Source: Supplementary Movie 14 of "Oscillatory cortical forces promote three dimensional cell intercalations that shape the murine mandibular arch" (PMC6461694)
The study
The authors image living, intact mouse embryos by light sheet microscopy and combine this with tissue mechanics, a tension sensor and mutants to study how the mandibular part of the first branchial arch, a core of mesenchyme covered by a single-layered epithelium, acquires its shape.

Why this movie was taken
It is a close-up of a small volume of several mesenchymal cells in the middle region of the arch, in a 20 somite embryo carrying CAG::H2B-GFP. Green is H2B-GFP and marks nuclei; cell membranes are not visible in the frames supplied. It is a single-panel 3D rendering in a box with X, Y and Z scales, apparently in µm, reaching about 45 along Y and just over 35 along Z. The box is seen from different angles in the first and last frames, so changes of viewpoint must be separated from movement of nuclei. The light sheet method used 10 min intervals; the exact duration of this clip is not certain, and no clock is visible in the two frames supplied.

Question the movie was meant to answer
How, if at all, do the positions of neighbouring mesenchymal cells change relative to one another in this region over time?

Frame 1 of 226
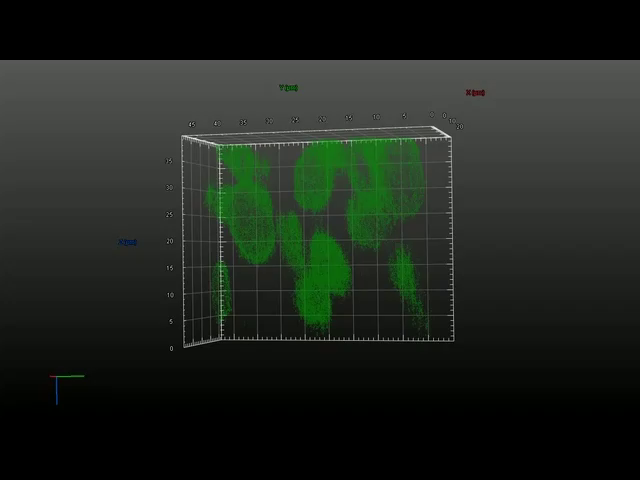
The mesenchyme filling the core of the mandibular arch is a loose three-dimensional tissue, in which cells probably hold their neighbours through protrusions and cadherin contacts within a hydrated matrix, under a single-layered epithelium. At about 20 somites the arch is growing out from the side of the embryo, and in general such a core can change shape through division, oriented growth or cells exchanging places. Exchange requires contacts to be remodelled, which depends on cortical actomyosin tension and adhesion. This movie tests whether neighbours in the middle region keep or swap their positions.

H2B-GFP is bound into chromatin, so each labelled body is one nucleus standing in for its cell. Roughly ten nuclei, some cut by the edges of the volume, are packed closely at high Z and more sparsely at low Z. Most are smooth ovals roughly 10 by 15 µm, as expected in interphase, and none is clearly a condensed mitotic plate. A few look slender, either elongated or only partly captured. The dark gaps hold unlabelled cytoplasm and matrix, so they need not be empty. Two nuclei in the low-Z centre overlap, but in this view they may lie at different depths along X. One time point sets only the starting arrangement; it cannot show movement.

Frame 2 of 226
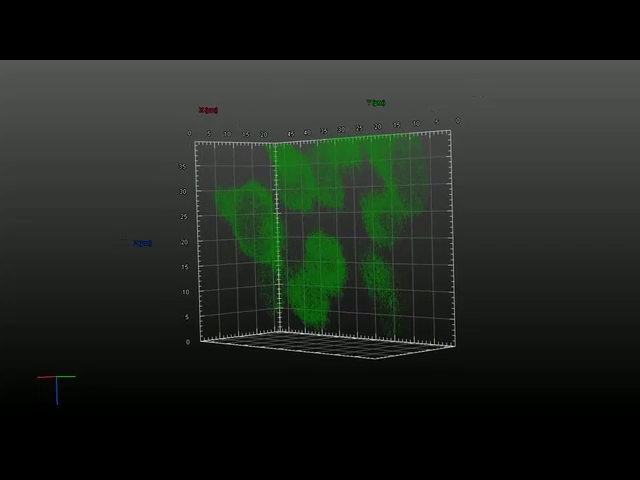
The mesenchymal cells show no clear neighbour exchange here. The viewpoint has swung round the Z axis, which by itself would shift nuclei sideways past one another while leaving their heights alone. That is largely what is seen: the large oval nucleus still spans about 16 to 31 µm in Z, and the low-Z pair about 3 to 21 µm. The slender nucleus that lay between them no longer stands apart, most likely because it now projects onto the large oval. Any small real movement is hidden by the rotation.

The new angle does clarify the packing. The low-Z pair still overlaps, so these two cells are probably true close neighbours, which weakens my earlier suggestion that they might merely lie at different depths. The slender low-Z nucleus near the low-Y side looks narrow from both angles, favouring real elongation, although cropping remains possible. No nucleus shows mitotic condensation or separating daughters.

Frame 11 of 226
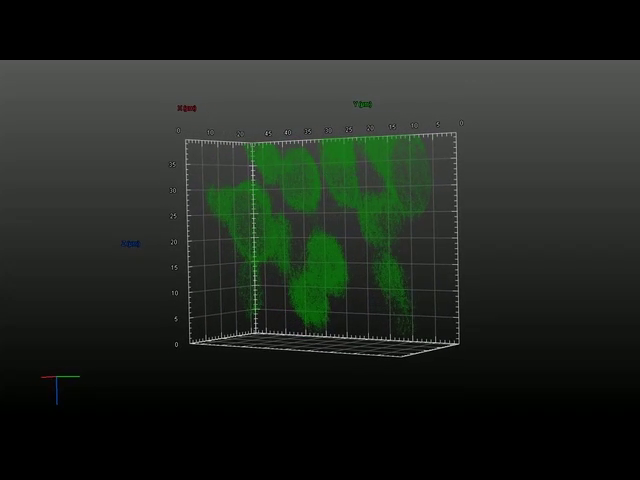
The mesenchymal cells keep their arrangement over this interval, with no neighbour exchange that can be separated from the continuing turn of the view. The slender nucleus comes steadily back out of the large oval's outline, at about 13 to 25 µm in Z. That supports my earlier reading that it was only hidden by overlap, so its reappearance is not a cell moving out between neighbours. The low-Z pair still overlaps and keeps its height, and its two members slide together as the view turns. Their nuclei therefore probably lie within 2 to 3 µm of each other in depth, as close neighbours would, although contact itself is not visible. Real intercalation would change distances between particular nuclei, rather than shift them sideways according to their depth.

At high Z, what looked like a nearly continuous band resolves into separate ovals with unlabelled gaps, where cytoplasm and matrix probably lie. No nucleus condenses or splits. The sparse signal of the slender low-Y nucleus keeps partial capture possible. Possibly little or no biological time has passed.

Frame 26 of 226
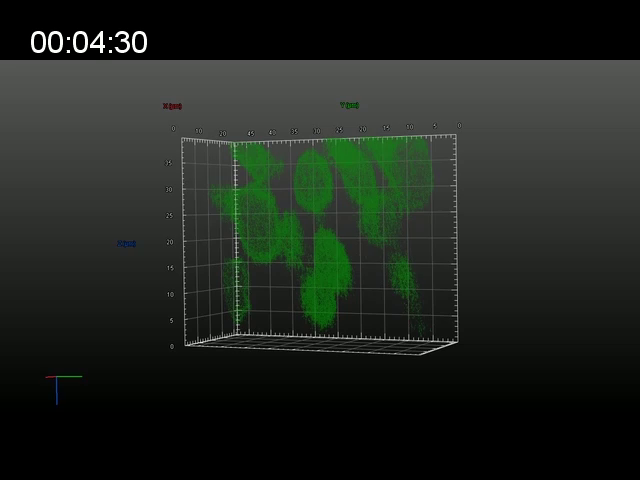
The mesenchymal cells have now made their first separable movement: a small shift towards low Y in which neighbours stay beside one another. With the box held still, most nuclei step sideways by roughly 1 to 2 µm, so this is no longer the turning view. A shared shift could be tissue flow as the arch grows, or embryo drift. Small differences remain on top of it: the large oval advances slightly further than the slender nucleus beside it, and the lower member of the low-Z pair slides further beneath its partner. Such jostling would fit cells shifting on deformable contacts, but it is not neighbour exchange.

The move comes as one step, probably a new acquired volume, since the clock advances more finely than 10 min sampling. The low-Y slender nucleus loses part of its tail, possibly as it leaves the volume. No division is visible.

The clock started only after the turn, so my earlier "no exchange" readings probably described a single time point.

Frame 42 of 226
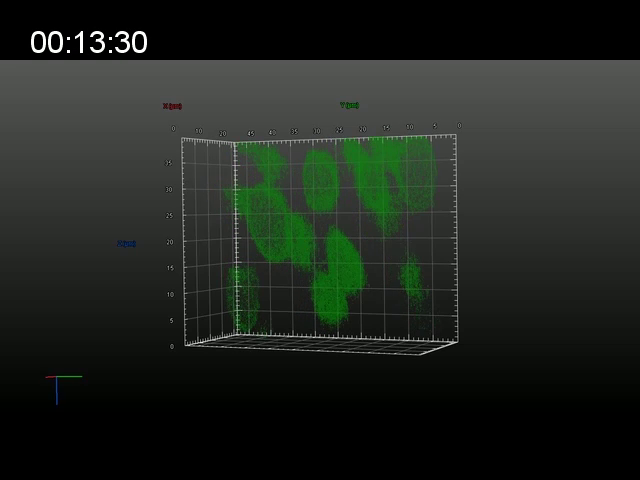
The mesenchymal cells keep drifting together towards low Y, and small differences in pace now loosen their packing without any neighbour exchange. Nuclei advance about 1.5 to 2.5 µm in two steps with the view fixed, so tissue flow or embryo drift probably carries most of this movement. The upper member of the low-Z pair gains perhaps 1 µm on the oval above it, and a notch opens between the pair as their overlap shrinks. The large oval tilts and its slender neighbour broadens while staying alongside, which could mean nuclei turning or deforming as cells tug on compliant contacts, though membranes would be needed to show that.

At high Z, gaps between crowded nuclei close at 9:00 and reopen at 13:30. H2B-GFP signal swells across the whole volume and shrinks again at the same two steps, so this is better read as a brighter acquisition than as cells jostling. The low-Y nucleus shrinks as the high-Y one fills out, probably leaving and entering the volume. None divides.

The low-Z partner's slide underneath did not continue. Steps come about every 4.5 min on the displayed clock although the stated sampling was 10 min, so true speeds are uncertain by about twofold.

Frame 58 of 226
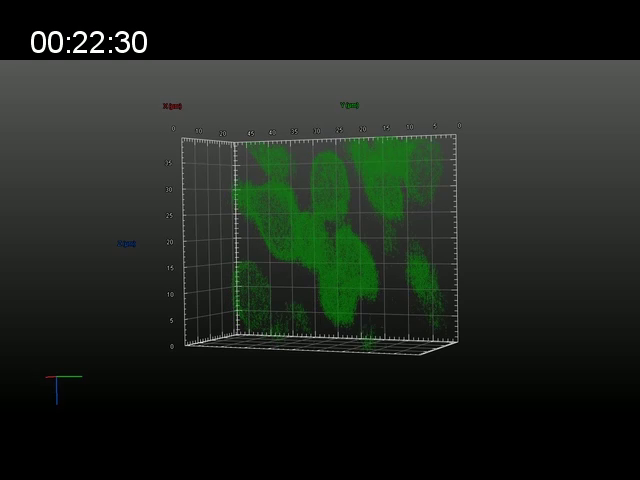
The mesenchymal cells continue their shared drift towards low Y, and their order stays the same, with no neighbour exchange. Most nuclei advance roughly 2 to 3 µm in two steps, at about 18:00 and 22:30, and rest between them, which supports 4.5 min spacing. Within that drift, the lower member of the low-Z pair extends towards the tip of the slender nucleus, closing the gap there at the first step. These cells may be drawing closer, or the nucleus may be reshaping as its cell is squeezed or pulled.

At the second step, the slender nucleus and pair merge into one outline, but nearly every nucleus swells and faint ones appear at the base of the volume, so a brighter acquisition or lower display threshold is likelier than fused nuclei or sudden compaction.

The low-Y nucleus regains its length, so my reading that it was leaving the volume now looks doubtful. No division is evident.

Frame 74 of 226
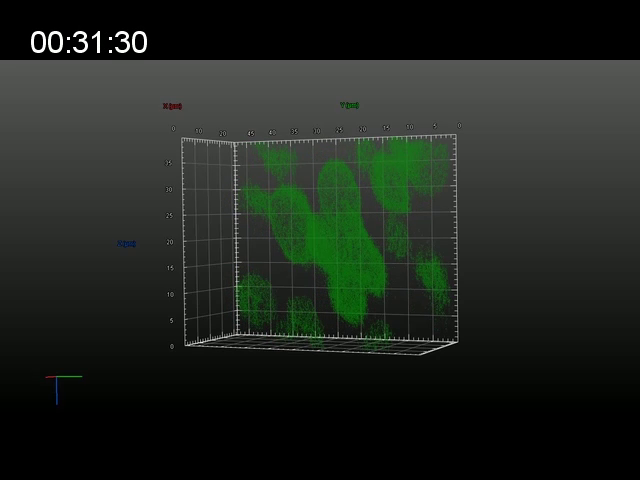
The mesenchymal cells keep drifting towards low Y in the same order, while the space between three central neighbours closes, the clearest local rearrangement so far. Nuclei advance about 1 to 3 µm in two steps, at about 27:00 and 31:30. The high-Z oval above the low-Z pair also descends 1 to 2 µm, and the opening bounded by it, the slender nucleus and the pair's upper member narrows to a slit, then disappears.

Those cells may be drawing together as adhesion and cortical tension reshape their contacts, which could precede an exchange. But this is a projection, so nuclei at different depths could merely overlap, and none has passed between two others.

Two faint nuclei at the base and one below the high-Z, low-Y cluster fill in, probably as more of each enters the volume. The low-Y nucleus shortens again near the volume's edge, so my doubt that it was leaving was premature. No division is visible.

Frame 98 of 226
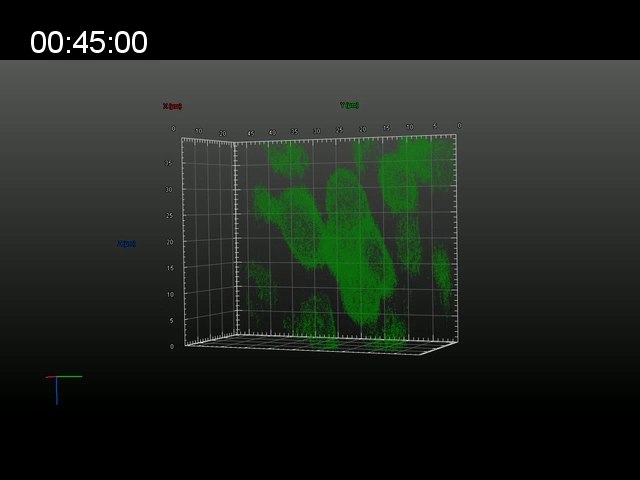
The mesenchymal cells keep moving towards low Y in the same order, but the central high-Z cell now clearly moves on its own course, towards the low-Z pair. Its nucleus descends roughly 1.5 to 2 µm, while the top of the neighbouring large oval and the lower tip of the pair hold nearly constant heights. A whole-embryo shift would not produce that difference. The closed central space stays closed, and the cleft between this nucleus and the large oval deepens, mostly by 45:00. The cell may be gaining contact below while loosening it on that side, as expected if adhesion and cortical tension were remodelling its contacts. Still, it has not clearly passed between two cells, and overlap in depth remains possible.

Most nuclei advance 1.5 to 3 µm in steps at 36:00, 40:30 and 45:00, consistent with 4.5 min sampling. The high-Y base nucleus fades and the low-Y one thins at the boundary, probably as both leave the volume. No division is visible.

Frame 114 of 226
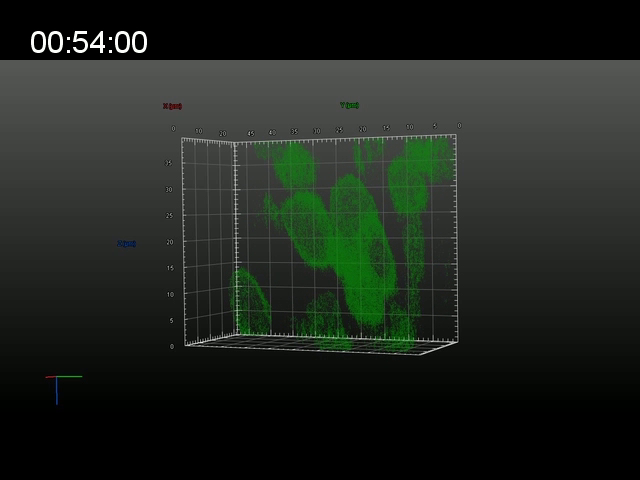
The mesenchymal cells keep streaming towards low Y by roughly 1 to 2 µm, and the central group now packs together vertically without swapping order. The tops of the central nucleus and the large oval each drop about 1 µm while the lower tip of the low-Z pair barely moves. The high-Y, high-Z nucleus sinks faster, mostly at 54:00, and closes on the large oval from above. These unequal paths favour local rearrangement over drift alone, perhaps as compliant contacts are drawn in. The large oval also advances slightly faster than the central nucleus, so their cleft becomes narrower and shallower; the deepening I took for loosening contact was therefore temporary.

At 49:30 a nucleus fills out at the high-Y edge, then moves lower; with no visible mother, entry into the volume is likelier than division. The low-Y nucleus almost disappears, probably leaving. The faint nucleus beneath the low-Y cluster becomes a long, thin streak, through stretching or overlap in depth. No condensation is visible.

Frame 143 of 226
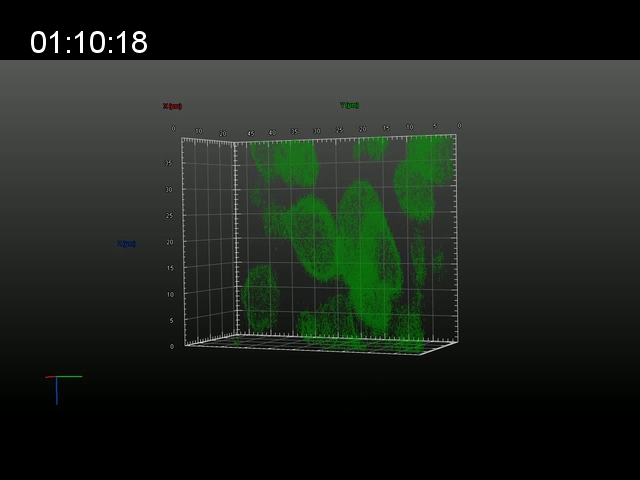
The mesenchymal cells keep moving towards low Y as a group, and their nuclei change tilt and spacing while neighbours stay neighbours. Most advance about 1.5 to 2.5 µm, in steps near 58:30, 1:03:00 and 1:07:30. The large oval's lower end descends 2 to 3 µm, mostly at 1:07:30, but its top only about 1 µm, and it stands more upright beside the central nucleus. The tip of the low-Z pair, level until now, drops about 1.5 µm at the same step. Shared drift cannot explain why the oval's two ends move unequally; the nucleus may be turning or stretching as its cell is pulled through compliant contacts, though a change in overlap could exaggerate it.

The high-Y, high-Z nucleus briefly stays close above the large oval, then the gap reopens from 1:03:00, so the approach I noted was temporary. This fits reversible jostling better than intercalation.

The high-Y base nucleus becomes a complete oval, supporting entry rather than division. Another faint nucleus appears beside the central base one, probably entering too, since no condensation or splitting is visible. The thin streak below the low-Y cluster breaks up, probably leaving the volume.

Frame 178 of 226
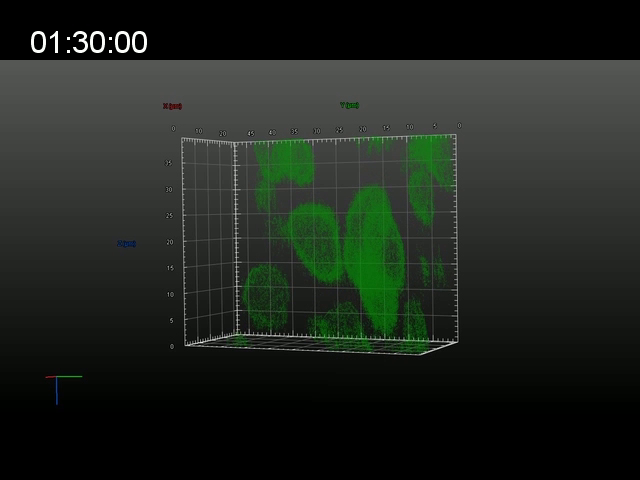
The mesenchymal cells still drift towards low Y, but less evenly, so two close neighbours begin to separate while the central group tightens. The top of the central nucleus advances about 2 µm, whereas the large oval's centre moves less than 1 µm, and a thin cleft opens between them by 1:23:15 and largely persists. They may be easing a contact as the central cell is drawn closer to the low-Z pair, whose outlines increasingly merge with its own. Overlap in depth could also produce that merging, and no cell passes between two others.

The large oval's top drops 1 to 1.5 µm while its base holds, making it shorter and broader. The stretching I suggested earlier therefore did not last, which fits a soft nucleus deforming reversibly, or turning.

The high-Y base nucleus becomes rounder as the low-Y nuclei thin, probably through entry and exit at the volume's faces. No division is visible.

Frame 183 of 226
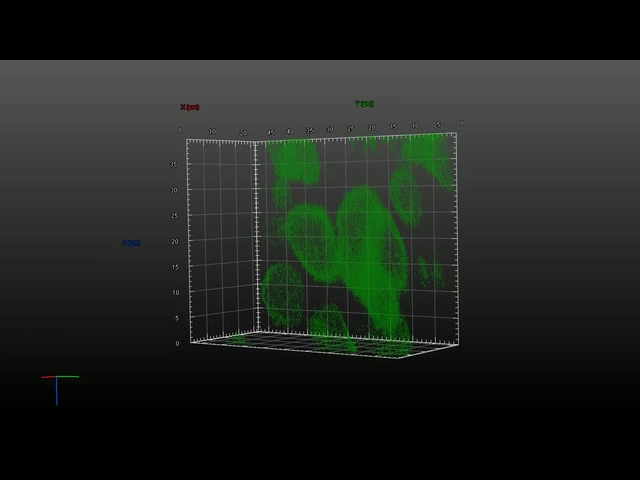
The mesenchymal cells show no new movement here. The view turns around Z again as the clock disappears, so this is most likely still the 1:30:00 time point. Nuclei keep their heights, with the large oval near 12 to 27 µm in Z and the central nucleus topping out near 30 µm, while they slide sideways by amounts that differ with depth.

This parallax helps judge which cells are real neighbours. The large oval and the central nucleus shift similarly, so they probably lie at similar depth, making the cleft between them, now narrower only because of the angle, more likely a real boundary. The lower tip of the central mass shifts differently from its top, so the low-Z cells probably lie deeper. That weakens my suggestion that the central cell was being drawn against this pair; some of their merging was probably overlap. The low-Y base nucleus now crosses that tip for the same reason, not by intercalation. No division is visible.

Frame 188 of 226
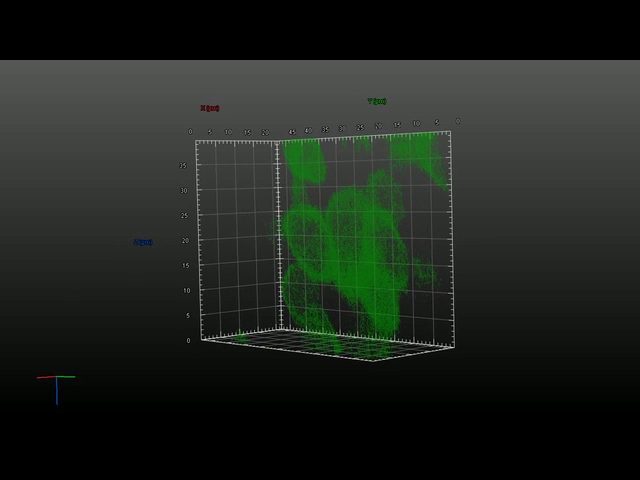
The mesenchymal cells show no new biological movement, and the end of the recording (probably still 1:30:00) now reveals more of their arrangement in depth. The nuclei hold their heights while the turning view slides them smoothly by different amounts, as parallax would.

The central mass separates into overlapping nuclei: the oval topping out near 30 µm, and an elongated neighbour on its low-Y side, topping near 26 µm. The elongated nucleus is likely the upper member of the low-Z pair, and with the pair's tip it now lies roughly 10 µm deeper along X than the central nucleus. In the opening turn the pair lay only about 2 to 5 µm deeper, so these cells probably moved apart in depth during the recording, while the large oval and central nucleus stayed at nearly one depth. The closing central space I first noted was therefore probably at least partly overlap rather than cells being drawn into contact. The large oval and central nucleus keep nearly the spacing expected from foreshortening, consistent with true neighbours.

The two base nuclei now overlap, and the low-Y, high-Z oval meets the central group, but their opposing shifts indicate different depths, not intercalation. No nucleus divides.

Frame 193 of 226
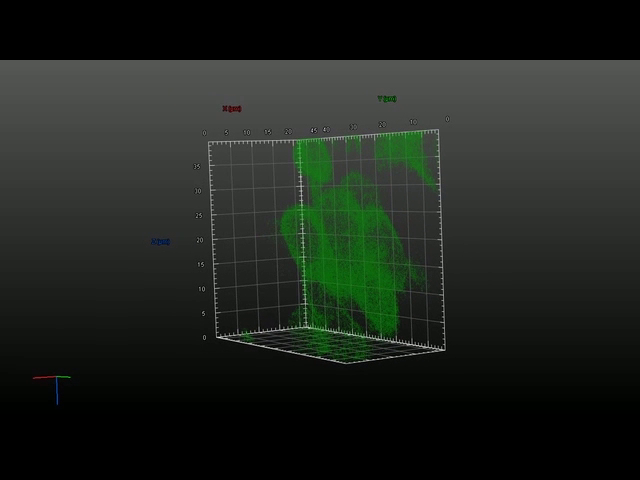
The mesenchymal cells show no new movement here; the view is still turning around Z, most likely on the last time point, and the nuclei keep their heights while changing alignment. The large oval and the central nucleus, topping out near 27 and 30 µm in Z, close up about as much as foreshortening predicts, which again suggests similar depth and plausible neighbours. The elongated nucleus beside them instead becomes more distinct from the central one, supporting separate cells at different depths. The low-Y, high-Z oval, topping near 33 µm, slides behind or in front of the central nucleus, and the high-Y base nucleus slips into the projection of the central mass. Both are parallax, not cells squeezing between neighbours.

The high-Y, high-Z nucleus shifts opposite to the large oval, so it probably lies at another depth, and the approach I read as packing at about 54 min need not have involved contact. No division is visible.

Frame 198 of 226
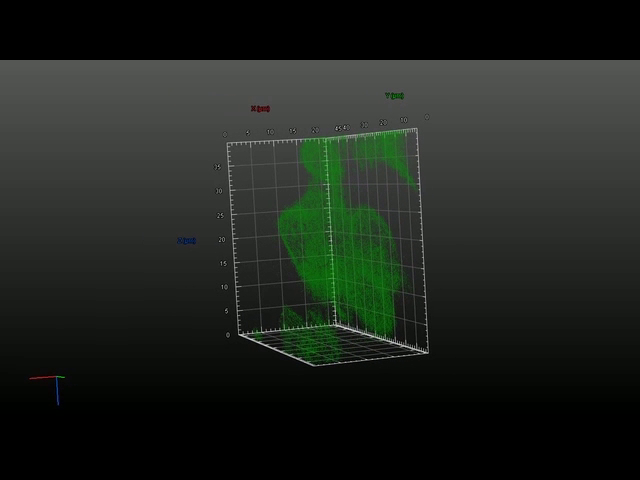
The mesenchymal cells show no new biological change. The view is still turning around Z, most likely on the final time point, and it now looks more nearly along Y, revealing how the central neighbours are arranged in depth. The nuclei keep their heights while the central nucleus slides into the projection of the large oval, leaving one broad outline. They are probably separated mainly along Y, so the vanishing cleft does not mean the cells have moved together.

The elongated nucleus, topping near 26 µm in Z, instead stays well apart from the large oval, and a notch opens beside it. It therefore probably lies at a different X position, strengthening the view that the central space noted earlier closed at least partly by overlap. Likewise, the column of signal joining the high-Y, high-Z nucleus to the group below is probably superimposed nuclei. The base nuclei emerge from under the central mass, again without intercalation. No nucleus divides.

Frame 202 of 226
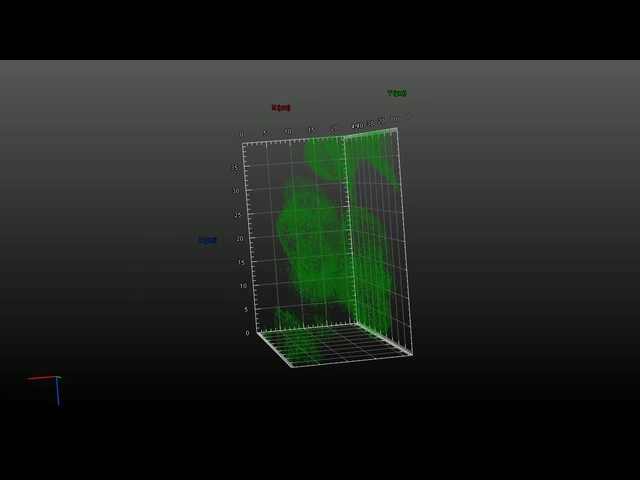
The mesenchymal cells show no new biological change. The view is still turning towards Y, most likely on the final time point, and nuclei hold their heights while their overlaps change smoothly.

The high-Z nucleus, probably the high-Y one, now parts from the central group, with a dark gap at about 31 to 32 µm in Z. Overlap in projection cannot prove contact, but a clear gap does show these two nuclear surfaces are apart. This supports superimposition as the source of much of the earlier column, although a faint strip remains beside it. Their cells could still touch through unlabelled cytoplasm or protrusions.

The large oval and central nucleus stay superimposed, consistent with separation mainly along Y. A fainter cap reaching about 32 µm above them is probably the low-Y, high-Z oval. The elongated nucleus keeps its place at higher X, again favouring overlap over compaction in the central space. No division or intercalation is visible.

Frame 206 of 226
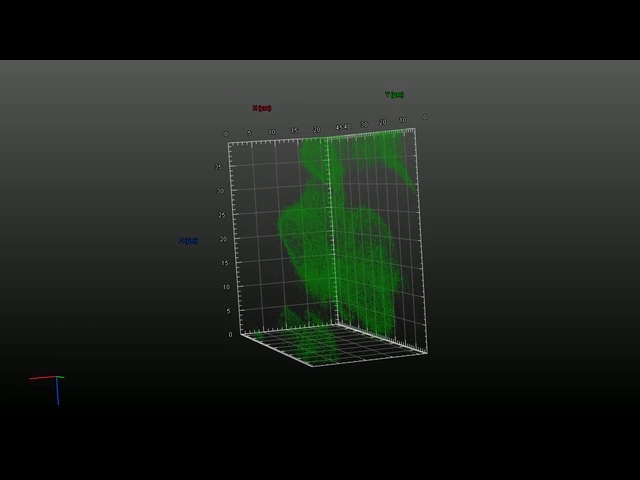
The mesenchymal cells show no new biological change. The view is now turning away from the Y axis, most likely on the final time point, and nuclei hold their heights while their overlaps shift smoothly.

The large oval emerges again as a separate shoulder topping near 26 to 27 µm in Z, as the central nucleus slides out from its projection. Their reappearance as two outlines supports separate cells lying side by side mainly along Y, not fused or merged ones. The gap below the high-Z nucleus, open at about 31 to 32 µm, fills as the fainter cap and central nucleus pass beneath it in projection. Because one angle showed those surfaces apart, this closing is overlap rather than contact forming. The elongated nucleus overlaps the central mass more along its flank but keeps its own shoulder near 26 µm.

At the base, the faint signal resolves into two peaks, consistent with two nuclei cut by the volume's face. No division or intercalation is visible.

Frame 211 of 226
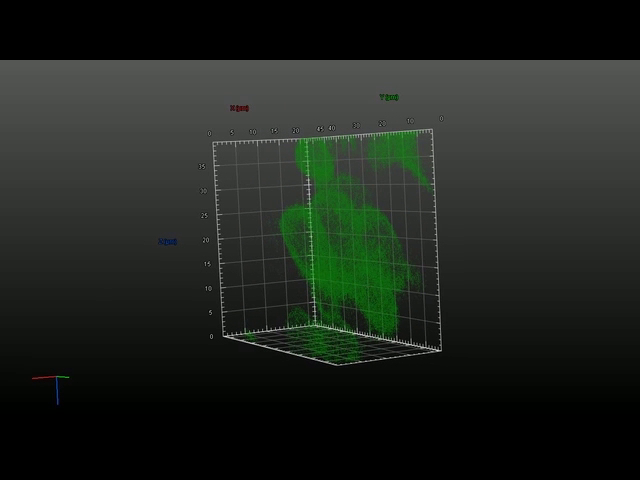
The mesenchymal cells show no new biological change. The view is still turning away from the Y axis, probably on the last time point, and nuclei keep their heights while their overlaps shift smoothly. The central nucleus now rises to about 30 µm in Z between the large oval and the elongated nucleus, which both top near 26 to 27 µm. This restores the order seen before the turn, with three outlines side by side, as expected if only the viewpoint changed. The elongated nucleus remains a distinct shoulder.

The broad column below the high-Z nucleus thins to a narrow neck as the faint cap, near 32 µm, slides out towards low Y. That fits superimposed nuclei at different depths, not a cell bridging the gap. One base nucleus likewise slips towards the central mass in projection, without intercalation. No nucleus divides.

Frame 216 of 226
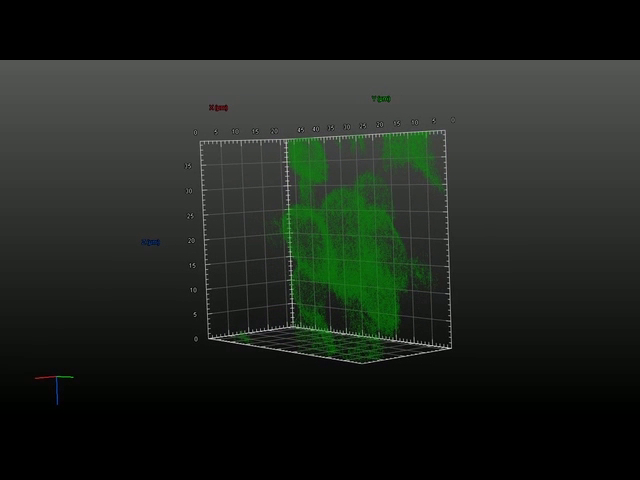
The mesenchymal cells show no new biological change. The view is still turning, probably on the last time point, and the nuclei keep their heights while shifting smoothly by depth. The large oval, central nucleus and elongated nucleus spread apart in unchanged order, their tops still near 26, 30 and 26 to 27 µm in Z. The low-Y cap near 32 µm now stands out as its own rounded outline, so it is very probably a separate nucleus at another depth rather than part of the central one.

A faint strip still hangs below the high-Z, high-Y nucleus even though the cap and central nucleus have slid clear of it. Superimposition of those two therefore cannot explain the whole neck, as I suggested; it may be a tapering end of that nucleus or a slender, weakly captured one. H2B-GFP cannot show whether a cell protrusion lies there.

Base signal now meets the underside of the large oval, through parallax rather than intercalation. No nucleus divides.

